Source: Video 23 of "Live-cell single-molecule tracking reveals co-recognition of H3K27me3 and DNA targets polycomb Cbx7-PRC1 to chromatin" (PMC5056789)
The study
The authors track single HaloTag-fused Cbx proteins in living mouse embryonic stem (mES) cells, using knockout lines and mutated proteins, to ask how these proteins are targeted to chromatin.

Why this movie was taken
It is one of the 'fractional studies', in which single molecules are tracked and their diffusion coefficients are used to sort them into chromatin-bound, intermediate and fast-diffusing populations. The protein is a fragment: the chromodomain of Cbx7 alone (amino acids 8–62) fused to HaloTag, stably expressed at basal level (no doxycycline) in wild-type (PGK12.1) mES cells. HaloTag is labelled with the dye JF549, sparsely enough that individual spots can represent single molecules; the green is a display colour. A single panel, filmed with inclined (HILO) illumination, 2D projection of 3D motion. Exposure 30 ms with no dark interval; 500 frames, printed clock 0 to 14970 ms. Scale bar 2 µm. No separate marker outlines the nucleus or DNA.

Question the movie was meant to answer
How do single molecules of the isolated Cbx7 chromodomain move in living cells, and do any of them stay in place?

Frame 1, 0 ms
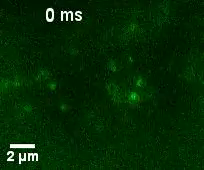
Single copies of the Cbx7 chromodomain are being followed in living mES cells. Full-length Cbx7 is a subunit of PRC1, the Polycomb complex that helps keep developmental genes silent. Its chromodomain has an aromatic pocket that recognises H3K27me3, the mark made by PRC2, but other work finds that binding weak, and the domain can also bind nucleic acid. This fragment lacks the AT-hook-like motif and the C-terminal box that joins Cbx7 to Ring1b, so the movie asks whether the chromodomain alone can hold a molecule on chromatin. With HaloTag it is only about 40 kDa, probably small enough to cross nuclear pores passively, and without a nuclear marker I cannot assign each molecule to a compartment.

At 0 ms a few molecules are already compact enough to resolve, including one bright spot with a dimmer neighbour just over 1 µm away and several fainter ones across the field. A freely diffusing protein this size could cover most of a micrometre in 30 ms and smear, so these compact spots were probably slow during this exposure. The broader, dim patches could be mobile molecules or ones out of focus. The brightest spot may hold more than one dye. Only persistence in later frames can show whether any is bound.

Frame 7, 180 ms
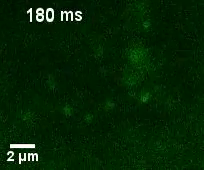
Most chromodomain copies keep moving, but a few pause, which fits brief, weak contacts better than stable anchoring. The bright molecule and its dimmer neighbour stay compact within a few hundred nanometres through about 60 ms. The neighbour then broadens at 90 ms, while the bright one is still compact. By 120–150 ms hazy signal 1–2 µm wide fills this area, and the compact spot there at 180 ms is offset and may be another copy. Release into rapid diffusion would explain the change, but so would drift out of focus, bleaching or the arrival of other copies.

At least one fainter molecule persists through all 180 ms, wobbling by roughly 0.3 µm. That is more than expected for tightly held chromatin, so it may be in the intermediate population, perhaps repeatedly touching chromatin, although dim signal makes its position uncertain. Compactness at 0 ms therefore did flag some slow molecules, but 180 ms is too short to establish stable binding, or that H3K27me3 holds them.

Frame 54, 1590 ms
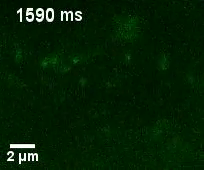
Most chromodomain copies keep exchanging through the thin illuminated layer, and the clearest pauses here last only about 0.2 s. Two copies in the left half of the field show this best. One keeps within about 0.2 µm in every frame from 450 to 630 ms, and a brighter one holds within about 0.3 µm from 450 to 540 ms, then has close counterparts until 660 ms. Brief or repeated weak chromatin contacts would give this, as would slow diffusion in a crowded nucleus.

The place of the 180 ms spot looks occupied again at 420 ms and, about 0.3 µm off, at 660 ms, but it is empty from 450 to 600 ms. Separate visits, by one copy or several, therefore explain it better than one half-second dwell.

The hazy streak at 1110 ms spans about 2.6 µm, too far for one freely diffusing copy to cover easily in 30 ms, so it is probably several mobile or out-of-focus copies. The compact spots at 1590 ms are all elsewhere.

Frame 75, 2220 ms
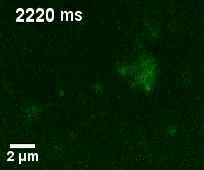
Most chromodomain copies are still changing position too quickly to be anchored, but one dim copy just left of centre is slow for this whole interval. It can be followed almost frame by frame from 1590 to 2220 ms, fading at times, and creeps a little over 1 µm, usually moving about 0.1 µm or less per frame. That is too far for firmly held chromatin and far too slow for free diffusion, so it fits the intermediate population, probably through repeated weak contacts. Its continued motion also argues against dye stuck to something immobile.

The bright spots at 1920 and 2010 ms, about 0.4–0.5 µm apart, are less convincing, because no equally bright compact spot lies between them at 1950 or 1980 ms. Fast excursions by one molecule or different copies would explain them. Another is there at 2070 ms, and the bright spot at 2100 ms lies about 1.7 µm further off.

At 2220 ms bright haze about 3 µm across fills a region that held only separate spots and a short smear at 2100 ms. It is too broad for one freely diffusing copy, and probably reflects several mobile or out-of-focus copies. Its abrupt appearance argues against a stable Polycomb body.

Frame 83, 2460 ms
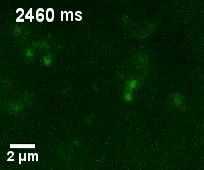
Two chromodomain copies are now clearly slow, while those around them keep moving. A small spot toward the left is present in every frame from 2220 to 2400 ms, wandering about 0.4 µm, and a dimmer spot had lain nearby in every frame since about 2040 ms. It is gone by 2430 ms. If this is one molecule, it stayed slow for about 0.36 s, probably through repeated weak chromatin contacts. Its loss could mean unbinding, bleaching or leaving the focal layer, so this is only a minimum dwell. The dim copy just left of centre also remains, shifting by no more than about 0.2 µm, though it fades at some points.

The broad haze narrows by 2250 ms and has broken into dim, separate patches by 2310 ms, supporting mobile or out-of-focus copies over a stable Polycomb body. At 2460 ms, two joined bright spots about 1 µm apart lie where no compact spot was visible at 2430 ms. They could be two copies, or one freely diffusing molecule that slowed twice during the exposure.

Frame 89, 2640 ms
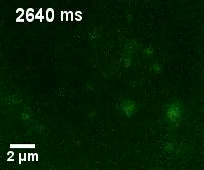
Most chromodomain copies are still moving freely, but two dim ones remain near their places. The slow copy just left of centre drifts back by only a few tenths of a micrometre across the interval. Another, about 2.5 µm below it, recurs within about 0.3 µm from 2490 to 2580 ms. Slow, loosely confined motion on or near chromatin fits both, although they are too dim for exact positions.

The brightest candidate did not last. The joined pair at 2460 ms becomes a single bright, elongated patch at 2490 ms, a dimmer remnant lies about 0.3–0.4 µm away at 2520 ms, and only diffuse signal is left by 2550 ms. This could be two copies overlapping and then separating, or one molecule briefly confined before release, bleaching or defocus. Brightness is thus a poor guide to retention here.

Late in the interval, one patch stays within about 0.3 µm from 2610 to 2640 ms but broadens, so it looks slowed rather than fixed. A fainter molecule elsewhere may step 0.5–0.7 µm per frame from 2580 to 2640 ms, too far for chromatin-bound motion. The two large patches at 2640 ms are too diffuse to call bound.

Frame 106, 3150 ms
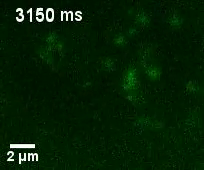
A second slow chromodomain copy appears, while most others keep exchanging. A small spot near the upper edge of the field is first detected at 2850 ms and then seen in every frame to 3150 ms, so replacement by other copies is unlikely. It creeps about 0.6 µm in 300 ms, too far for tightly held chromatin but slow for free diffusion, and most of the shift comes early. That suits a molecule in the intermediate population settling through repeated weak contacts. The dim copy just left of centre also remains, moving only about 0.4 µm over the interval, so it has now been slow for about 1.5 s.

One of the two large patches from 2640 ms remains within about 0.5 µm at 2730 ms, still broad, and is gone by 2820 ms; the other is already absent at 2730 ms. Neither was stably retained. The bright, 2 µm-long patch and its neighbour at 3150 ms occupy an area with only dim signal at 3060 ms, so they are probably newly arrived mobile or defocused copies.

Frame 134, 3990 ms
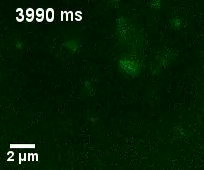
A minority of chromodomain copies now clearly stay near one place for much longer than the usual pauses. The spot near the upper edge is present in every frame from 3150 to 3990 ms and stays within about 0.3 µm, so it has settled after its earlier creep. The dim copy just left of centre also continues, faint at 3720 and 3840 ms but followed through them, and wanders about 0.4 µm around its place. Replacement is unlikely for either. Chromatin binding with local chromatin motion fits the first, as does rapid rebinding at one site; looser, repeated contacts fit the second. Neither began fixed in place, which makes stuck dye less likely.

At a third site, a compact spot is present in every frame from 3240 to 3720 ms within roughly 0.3 µm, about half a second. It is fainter and displaced by 3750 ms and gone from there by 3840 ms, when the nearest bright signal is about 0.7 µm off, consistent with release, bleaching or replacement. The haze around it keeps changing, as expected if most copies remain mobile.

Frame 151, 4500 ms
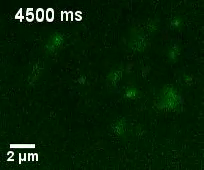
One chromodomain copy is firmly held and another only loosely, while most still exchange. The spot near the upper edge is present in every frame and stays within about 0.2 µm, 1.35 s after settling at 3150 ms. Stable binding or rapid rebinding at one chromatin site fits better than replacement.

The dim copy just left of centre holds within about 0.3 µm until 4410 ms, then slides roughly 0.4–0.5 µm by 4500 ms in small successive steps, broadening slightly. The same molecule shifting its loose foothold explains this better than replacement. It has now been slow for about 2.9 s, longer than the firmly held copy. Another dim spot, about 2.5 µm below it, is still there at 4080 ms but gone by 4170 ms, through release, bleaching or defocus.

The large bright patch at 3990 ms is gone by 4080 ms, and the bright patches at 4320 and 4500 ms largely lack fixed counterparts. Some outshine the retained spot despite being broader, so they probably include several mobile copies rather than bound ones.

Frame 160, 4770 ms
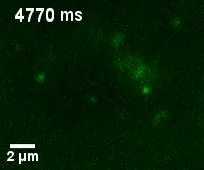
The copy near the upper edge is still held, 1.6 s after settling: it stays within about 0.1–0.2 µm in every frame, favouring chromatin binding or rapid rebinding over replacement.

The slow, dim copy just left of centre is lost here. It is still near its place at 4590 ms but cannot be followed beyond about 4620 ms. That ends a stay of about 3 s in the intermediate state, during which it moved by about 1 µm without ever jumping. Release, bleaching or defocus could end it.

Further left, a compact molecule shifts only about 0.15 µm from 4590 to 4620 ms, but the next compact spot is some 2 µm away at 4680 ms, then keeps within about 0.4 µm of there until 4770 ms. If one molecule, it probably paused, diffused rapidly and paused again, sampling chromatin; two copies explain it at least as well.

The large patch from 4500 ms is gone by 4590 ms. Haze in one central region from 4560 to 4770 ms keeps changing shape, suggesting mobile or out-of-focus copies rather than a stable Polycomb body. The sharp spot below it at 4770 ms is too new to call bound.

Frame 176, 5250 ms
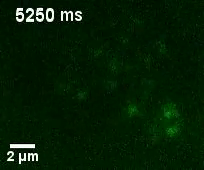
The chromodomain copy near the upper edge has lost its foothold, ending the most tightly held stay so far. It is in place within about 0.1 µm, in every frame, until 5040 ms and absent from 5070 ms on. It was visible for about 2.2 s from 2850 ms, the last 1.9 s nearly fixed. It disappears within one or two exposures without a long fade, which fits bleaching or release into fast diffusion better than slow drift out of focus. Its earlier creep and its loss make permanently stuck dye less likely.

A dim copy below centre may be in the intermediate population: a faint, sometimes blurred spot recurs within roughly 0.5 µm in nearly every frame from the start of the interval to 5160 ms, then lies about 0.5 µm off by 5250 ms. Loose, repeated contacts would fit, as would replacement.

The sharp spot of 4770 ms is gone by 4860 ms, so it was not held. The nearby haze compacts, breaks apart, refills and has nearly vanished by 5250 ms, as expected of mobile or defocused copies. The broad patches at 5250 ms are not demonstrably bound.

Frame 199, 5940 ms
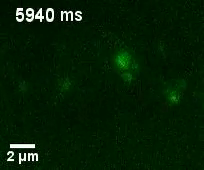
Chromodomain copies are again pausing at several places, one of them a place used before. From about 5430 to 5760 ms a spot lies within roughly 0.4 µm of where the upper-edge copy was held until 5040 ms, though that place was empty for nearly 400 ms in between. Rebinding of the same molecule, arrival of another at a favoured chromatin site, or a dye blinking back on would all fit; it moves more than the earlier copy and is then lost.

The longest pause is toward the left, where a dim copy has counterparts within about 0.6 µm in nearly every frame from 5490 to 5910 ms. At 5940 ms only a broader patch lies there, about 0.8 µm off, as if the molecule loosened or was replaced; its brightening at 5820 ms may itself signal a second copy. This suits slow, loosely confined motion, probably through repeated weak chromatin contacts.

The sharp, bright copy at 5370 ms is absent at 5490 ms, so compactness again does not mean lasting retention. Lower right, a patch occupies nearly the same place at 5700 and 5940 ms, but only streaky haze lies there at 5820 ms, favouring mobile copies or rebinding over continuous binding. The brightest patch at 5940 ms is new and too broad to call bound.

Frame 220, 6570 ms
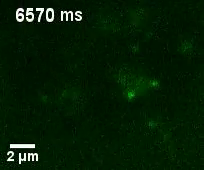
One chromodomain copy may again be held near the centre of the field, while the others keep exchanging. A broad patch at 6240 ms gives way to a bright signal at 6360 ms, then a sharper spot at 6480 and 6570 ms, with its centre moving only about 0.2–0.3 µm between successive points. If one molecule, it has stayed at least 330 ms, settling from loosely confined motion into tighter contact with chromatin; the extra breadth and brightness early on could equally be a second copy overlapping it. A compact spot also sat within about 0.3 µm of this place at 6060 ms, but the site was empty at 6150 ms, so rebinding, refocusing or a new arrival is possible.

The two brighter patches of 5940 ms were not retained: the right-hand one is gone by 6060 ms, and the central one is dimmer and displaced by about 1 µm. The small spot right of the held copy at 6360 ms is absent at 6480 ms; the one nearby at 6570 ms, about 0.6 µm off, may be another molecule.

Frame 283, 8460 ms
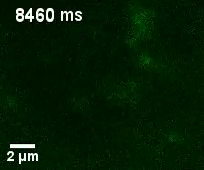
No chromodomain copy is retained for long across this stretch, so stays of a second or more remain the exception. The copy held near the centre is last seen in place at 6630 ms, after about 0.4 s, and is gone by 6660 ms through release, bleaching or defocus. A bright neighbour about 2 µm away recurs within about 0.5 µm from 6570 to 6780 ms, then leaves its place too.

The later pauses are short. A dim copy toward the left keeps within about 0.3 µm from 7950 to 8160 ms, and shifts by 0.5 µm in the next exposure. The brighter compact spots toward the left at 7500, 7830 and 8160 ms sit 1–2 µm or more apart, too far for one chromatin-bound molecule. The roughly 3 µm trail at 7200 ms is probably mobile copies smeared during the exposure.

Haze returns to the central region in changing shapes, perhaps because mobile copies concentrate there or repeatedly cross the focal layer. At 8460 ms the signal is mostly diffuse, with no demonstrably bound copy.

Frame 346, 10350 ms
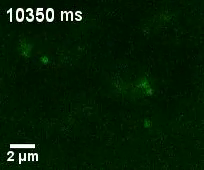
Most chromodomain copies remain mobile, but one place toward the left is occupied twice, the best candidate for retention since the copy near the centre was lost. A compact spot is there in every frame from 9540 to 9750 ms. The place is then empty from 9780 to 9900 ms, and a spot, faint at first, returns and stays within about 0.5 µm in every frame from 9930 ms to the end of the interval. Each visit fits chromatin binding or repeated rebinding. The break could be a brief excursion, defocus or blinking of one molecule, or the arrival of a second one, so the firm minimum dwell is about 0.4 s rather than the whole 0.8 s.

Lower right, a small spot at 9420 ms recurs within about 0.1 µm at 10350 ms, yet that place is empty at 9720 and 10020 ms. Chance, refocusing or a new arrival explains this as well as rebinding at a favoured site.

The brightest compact copies, at 9090 and 10020 ms, have no counterpart in place at the next point, and the broad central patches keep regrouping, as expected of mobile or defocused copies.

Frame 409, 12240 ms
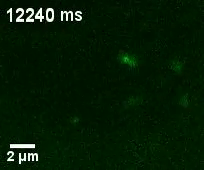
Chromodomain copies still mostly exchange, but two places lower in the field show how weak contacts could look: slow or recurrent without firm retention. At lower right, a spot lies within about 0.6 µm in nearly every frame from 10350 to 10980 ms, wandering constantly, joined by a second one around 10800–10860 ms, then faint at 10980 ms and gone. One loosely confined molecule, helped by passing copies, would fit better than a fixed site.

Lower left, a small spot is present in nearly every frame from about 10890 to 11460 ms and drifts only about 0.4–0.6 µm, so it was slow for more than half a second. The place is then empty. From about 11910 ms another dim spot approaches in small steps, covering roughly 0.7 µm, and lies within 0.2 µm of the 11280 ms position at 12240 ms. A new arrival or a return to a favoured chromatin site fits better than continuous binding.

The left copy is last seen at 10440 ms, so its second visit lasted about half a second. The bright pair at 11940 ms, about 1 µm apart, is absent at 12240 ms, so neither was held; the elongated bright patch now is new.

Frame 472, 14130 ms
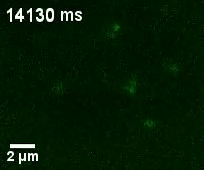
One chromodomain copy becomes firmly held above the centre of the field, while another may switch between slow and fast motion. The held copy is absent at 13320 ms, appears as a compact spot at 13350 ms, and is there in every frame to 14130 ms within about 0.1 µm, almost 0.8 s. Chromatin binding or rapid local rebinding fits best, with stuck dye still possible. At 14130 ms it is dimmer, with a faint patch about 0.7 µm away, probably a passing copy.

Toward the left, a compact spot is slow from 12930 to 13050 ms, fades, and is compact again nearby at 13170 ms. Spots then lie successively further on at 13200, 13230 and 13260 ms, about 1.5 µm in 90 ms, and from 13440 to 13740 ms a bright spot keeps within about 0.4 µm of the new place before vanishing. If this is one molecule, it was slow, diffused quickly, and was caught again for about 0.3–0.5 s, as expected when a copy samples chromatin. It is faint or missing between 13290 and 13410 ms, so a second copy is possible.

The lower-left spot of 12240 ms is last seen at 12450 ms; the bright elongated patch is gone by 12540 ms. The haze at 13200 ms spans over 4 µm and has vanished by 13500 ms, so it probably reflects several mobile or defocused copies.

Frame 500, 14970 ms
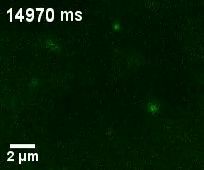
A few chromodomain copies can stay put while most keep moving. The copy above the centre is present in every frame, within about 0.15 µm, extending its stay from 13350 ms to about 1.65 s. It is still compact when the movie ends, so this is a minimum. The broader signal around it at 14550 ms sharpens again by 14700 ms, and the faint neighbour of 14130 ms is gone, as expected of copies passing by. Its position barely spreads with time, so it behaves like a molecule bound to chromatin or rebinding at one site, though a stuck dye remains possible.

Toward the left, a dim, sometimes blurred copy appears at about 14280 ms and keeps within about 0.4 µm in every frame to 14970 ms, about 0.7 s, so it too is retained, if less tightly or less exactly localised. The brighter central and right-hand copies lack lasting counterparts.

The chromodomain alone thus seems to allow occasional retention, not widespread anchoring. Whether H3K27me3 supplies it needs comparison with binding mutants or PRC2-deficient cells.

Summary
The Cbx7 chromodomain was filmed without the AT-hook-like motif or the C-terminal box that joins Cbx7 to Ring1b, so any hold on chromatin must come from the domain itself, through weak recognition of H3K27me3, nucleic acid contact, or both. Most copies kept exchanging through the illuminated layer for the whole 15 s. Their signals appeared, blurred or vanished from frame to frame. Broad haze formed and dispersed (2220, 8460, 13200 ms) but kept returning to one central region about 3 µm across, so mobile copies may concentrate there; its changing shape and its size do not suit a stable Polycomb body. A second group slowed for roughly 0.2–0.7 s while wandering a few tenths of a micrometre. One dim copy left of centre stayed slow for about 3 s (1590–4620 ms) yet shifted by about 1 µm. A few copies seemed held: one near the upper edge, visible 2850–5040 ms and nearly fixed from 3150 ms, and one above the centre from 13350 ms to the end. Losses could mean release, bleaching or defocus, so dwell times are approximate.

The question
The movie answers it in part. Isolated chromodomains are mostly mobile, some are slow, and a small minority probably stay in place. Only about a fifth of detected spots have a counterpart within about 0.3 µm in the next frame, of which a part is chance. In the study's recordings of full-length Cbx7 and histone H2A the same count gives about 60% and 75%, although each is a single recording with different labelling. The best retention is the upper-edge copy, within 0.3 µm from 3150 to 5040 ms, and the copy above the centre, within about 0.15 µm from 13350 to 14970 ms; both are present in every frame. The dim copy left of centre shows an intermediate behaviour, with slow, wandering motion. Population fractions need many cells. Without a nuclear marker or a binding mutant of this fragment, the movie cannot fully exclude stuck dye or identify H3K27me3 as the partner.

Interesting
1. The upper-edge copy crept about 0.6 µm from 2850 to 3150 ms before settling, visible in every frame, and a left-hand copy may have been slow, moved about 1.5 µm in 90 ms and been caught again (13170–13740 ms). This could be searching followed by capture on chromatin. Confidence is moderate for the first and low for the second, where copies may have been swapped. State-switching models, repeated with an aromatic-pocket mutant, would test it.

2. Two firm stays reached about 1.6–2.2 s, and one loose stay about 3 s, while most pauses were far shorter. The domain binds H3K27me3 peptide with a dissociation constant near 110 µM (PMC9666628), so one such bond would probably break quickly; long stays would then need rapid rebinding in dense H3K27me3, or nucleic acid contact. Nor need they mark specific sites: for PRC2 subunits in mES cells, stays counted as non-specific averaged about 0.9 s and specific ones about 10 s (PMC5970213). Confidence is high that long stays occur, low about their cause. Bleaching-corrected dwell times in PRC2-deficient cells and in nucleic-acid-binding mutants would separate these.

3. Spots reappeared near vacated positions: upper edge, lost after 5040 and back by 5430 ms; left, empty 9780–9900 ms; lower left, 11280 and 12240 ms. This suggests favoured landing sites. Confidence is low, since chance, blinking or refocusing could suffice. Comparing recurrence with randomised positions, alongside a nuclear and H3K27me3 marker, would test this.

